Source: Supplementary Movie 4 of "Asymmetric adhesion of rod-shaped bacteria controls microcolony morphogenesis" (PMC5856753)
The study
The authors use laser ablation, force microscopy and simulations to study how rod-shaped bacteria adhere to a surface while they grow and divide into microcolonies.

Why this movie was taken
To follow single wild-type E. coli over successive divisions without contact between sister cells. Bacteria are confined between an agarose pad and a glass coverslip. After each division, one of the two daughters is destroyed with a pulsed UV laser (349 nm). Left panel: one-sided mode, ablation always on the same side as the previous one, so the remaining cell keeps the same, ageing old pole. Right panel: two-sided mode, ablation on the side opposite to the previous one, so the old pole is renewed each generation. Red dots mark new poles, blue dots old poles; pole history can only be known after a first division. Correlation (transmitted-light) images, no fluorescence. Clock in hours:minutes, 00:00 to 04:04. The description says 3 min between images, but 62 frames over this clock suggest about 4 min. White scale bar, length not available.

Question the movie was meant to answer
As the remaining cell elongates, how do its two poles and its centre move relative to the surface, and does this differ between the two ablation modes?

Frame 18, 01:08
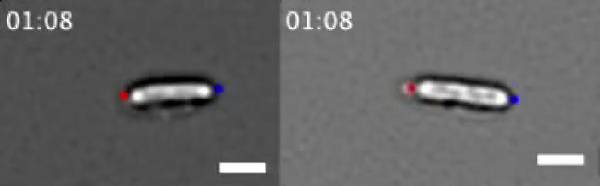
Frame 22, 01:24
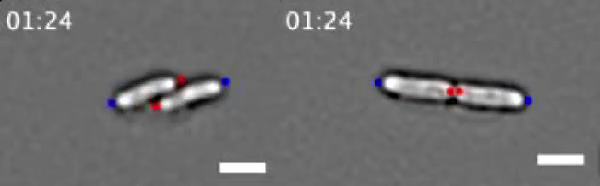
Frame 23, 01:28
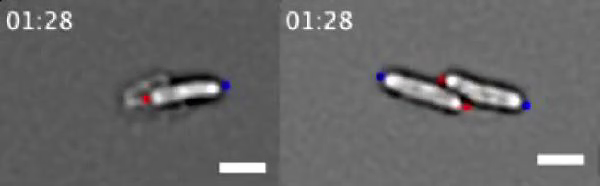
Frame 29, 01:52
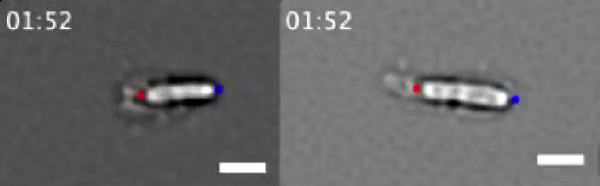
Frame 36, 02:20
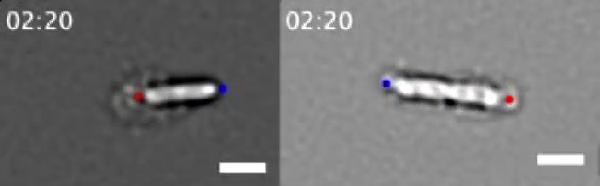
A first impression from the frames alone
The aged pole follows a sawtooth: it creeps to almost the same peak each generation and recoils with almost no net slip. Seen: before successive ablations the aged pole reaches nearly the same outermost position (about 01:20, 01:48, 02:12, 02:36, 03:08, 03:28), scattering by only a few hundredths of a scale bar. It then falls back by about 0.15-0.3 bar over each buckling or ablation. Over roughly three hours, outward creep and inward return nearly cancel. The notes report that it stays near one place and suggest contacts that break and re-form. Inference: breaking and re-forming should let position wander, whereas a repeatable peak and near-full return look more like an elastic tether or a restoring substrate: stretched adhesins or matrix, a deformed agar wall, or a focal contact set inboard of the pole. A fixed wall beyond the old pole would also give a repeatable peak.

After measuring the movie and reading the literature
Old bacterial pole creeps out, then slides back
In one filmed lineage of bacteria whose sister cell is destroyed after each division, the old end creeps outward about 0.7 micrometres per generation and the whole cell then slides back by as much; the outermost point repeats closely over seven divisions, the slide-back point does not, and ends that have been old for only one generation slide back too.

First the limits. This is one lineage, seven cycles, one image every four minutes. No force, mutant or other gel was measured, so the cause is inferred, and the test that would separate a spring from slip and re-attachment cannot be run.

When a rod-shaped bacterium divides between agar and glass, its daughters hold the surface mostly by their outer, old poles and push on each other. The same old pole, followed through seven cycles, creeps out 0.68 um on average and falls back 0.71 um; its outermost positions agree to 0.07 um SD in 7 of 7 cycles. That agreement is at the limit set by residual registration of up to about 1 px. The fall-back is not the stage: debris moves at most 0.74 px across 6 of 7 ablations while in five of these the cell moves 7-14 px (in the sixth, already buckled, about 1 px), and the check recovers an injected shift; it fails for the seventh pair. It is not shortening: the cell's interior moves with its tip.

The interpretation fares less well. A tether with one rest point should make the return point repeatable and the recoil match the preceding creep. Instead the return point scatters 2.7 times more than the peak (p = 0.015), and recoil is unrelated to preceding creep (r = -0.28, n = 6). The next creep makes up what was lost: p = 0.026 in this lineage, fragile to dropping one cycle, p = 0.0007 over 14 cycles including the two-sided panel, whose right side alone shows no tighter peaks. A stiff wall is awkward too, because the last outward step is the fastest.

It is not special to an aged pole: one-generation-old poles shift inward in 10 of 10 ablations by a similar mean, two of them barely. Nor does it need the laser: three of three buckled divisions retreat before ablation, as do outer poles in Movie 5 and, less clearly, Movie 3.

I favour release of load between two surface-held sisters, about 65%. A pull from the dead sister's space may add to it and is not excluded. The source paper has most parts: asymmetry below 0.5 implies creep, it reports post-division retreat, plots stick and slip of a colony pole, and models breakable elastic links. In the figures opened I found neither the return at ablation nor the repeated outer limit. Pili bringing bacteria roughly back to place in flow is the nearest outside result. What remains is a remembered outer limit rather than a remembered rest point, worth checking in other one-sided lineages with faster imaging and an independent fiducial.

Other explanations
1. Pure elastic tether returning to a fixed rest point (15%). For: whole-cell return, near-zero net slip; pili can extend and return a bacterium over micrometres in flow. Against: variable trough, r = -0.28 with preceding creep, n = 6. Decisive test, not possible here: second-scale imaging around ablation.
2. Wall, moulded agar pocket or substrate-bound patch setting the outer limit (contributes, about 35%). For: repeatable limit, pooled p = 0.0007 over 14 cycles. Against: the last step before the peak is the fastest in 6 of 6 comparable cycles (2.6-4.9 px against cycle means of 1.0-2.4 px per frame), where a stiff stop should slow it; the authors saw no furrow after washing, though that assay was at low resolution.
3. Space or collapse left by the dead sister draws the survivor in (contributes, about 30%). For: every shift points to the ablated side. Against: 3 of 3 buckling retreats before ablation and Movies 3 and 5 need no laser.
4. Geometry alone: constant division length and centre (15%). Could also produce creep that makes up for a deep trough. Against: the ablated side's outermost point is less reproducible (SD 3.3 px, from coarser dots) than the old pole (1.1 px).
5. Stage, crop or dot artefact (<3%): excluded in 6 of 7 ablations by the fiducial with positive control.
6. Effect of pole age (<5%): one-generation-old poles recoil as much.

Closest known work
PMC5856753 (source, opened): same cells, polar adhesion, post-division retreat, elastic breakable links. Left as new: the return at ablation, and the outer limit repeating better than the return point.
PMC3683016 (opened, passages), nearest outside: E. coli type 1 pili extend under flow, then contract and bring the bacterium approximately back to its original position. Same: micrometre-scale reversible tether. Differs: flow-driven, no growth or division, and the rest point is what is recovered.
PMC5491521 (opened, passages): multiple tethers detach and re-attach to initial positions; cocci, nanometre scale, no growth.
PMC4208374 (opened, passages): friction and elasticity of agar in confined E. coli colonies; no single-pole tracking in those passages.
PMC10259483 (opened, passages): cites the source for 2D-3D transition; P. aeruginosa twitching.
PMC4256016 (abstract only): yielding elastic tethers of E. coli in flow.

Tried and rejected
Dots as position marker: offset drifts 5-11 px. Debris boxes close to the cell: failed, with search-edge hits and one far-left box giving -2.1 px at 54-55, -5.2 at 34-35 and +8.0 at 48-49, where new debris enters the box; replaced by a box on debris below the cell. First injected-shift control failed (-8.2 instead of -12, a check, wide box); repeated in the tight box it passes for 6 of 7 pairs and fails for 40-42. Trough as first post-ablation frame: same result, r = -0.28 and +0.92. Pre-septation position: SD rises to 1.5 px. Summed over cycles 2-7 recoil exceeds creep slightly (4.9 against 4.0 um, with one more recoil than creeps). Two-sided sides alone: p = 0.083 each, n = 4, and on the right peaks are no tighter than troughs. One-sided shuffle test loses p < 0.05 when some single cycles are dropped. Movie 3: 4-5 px retreat at one end only, arrows overlaid, qualitative.

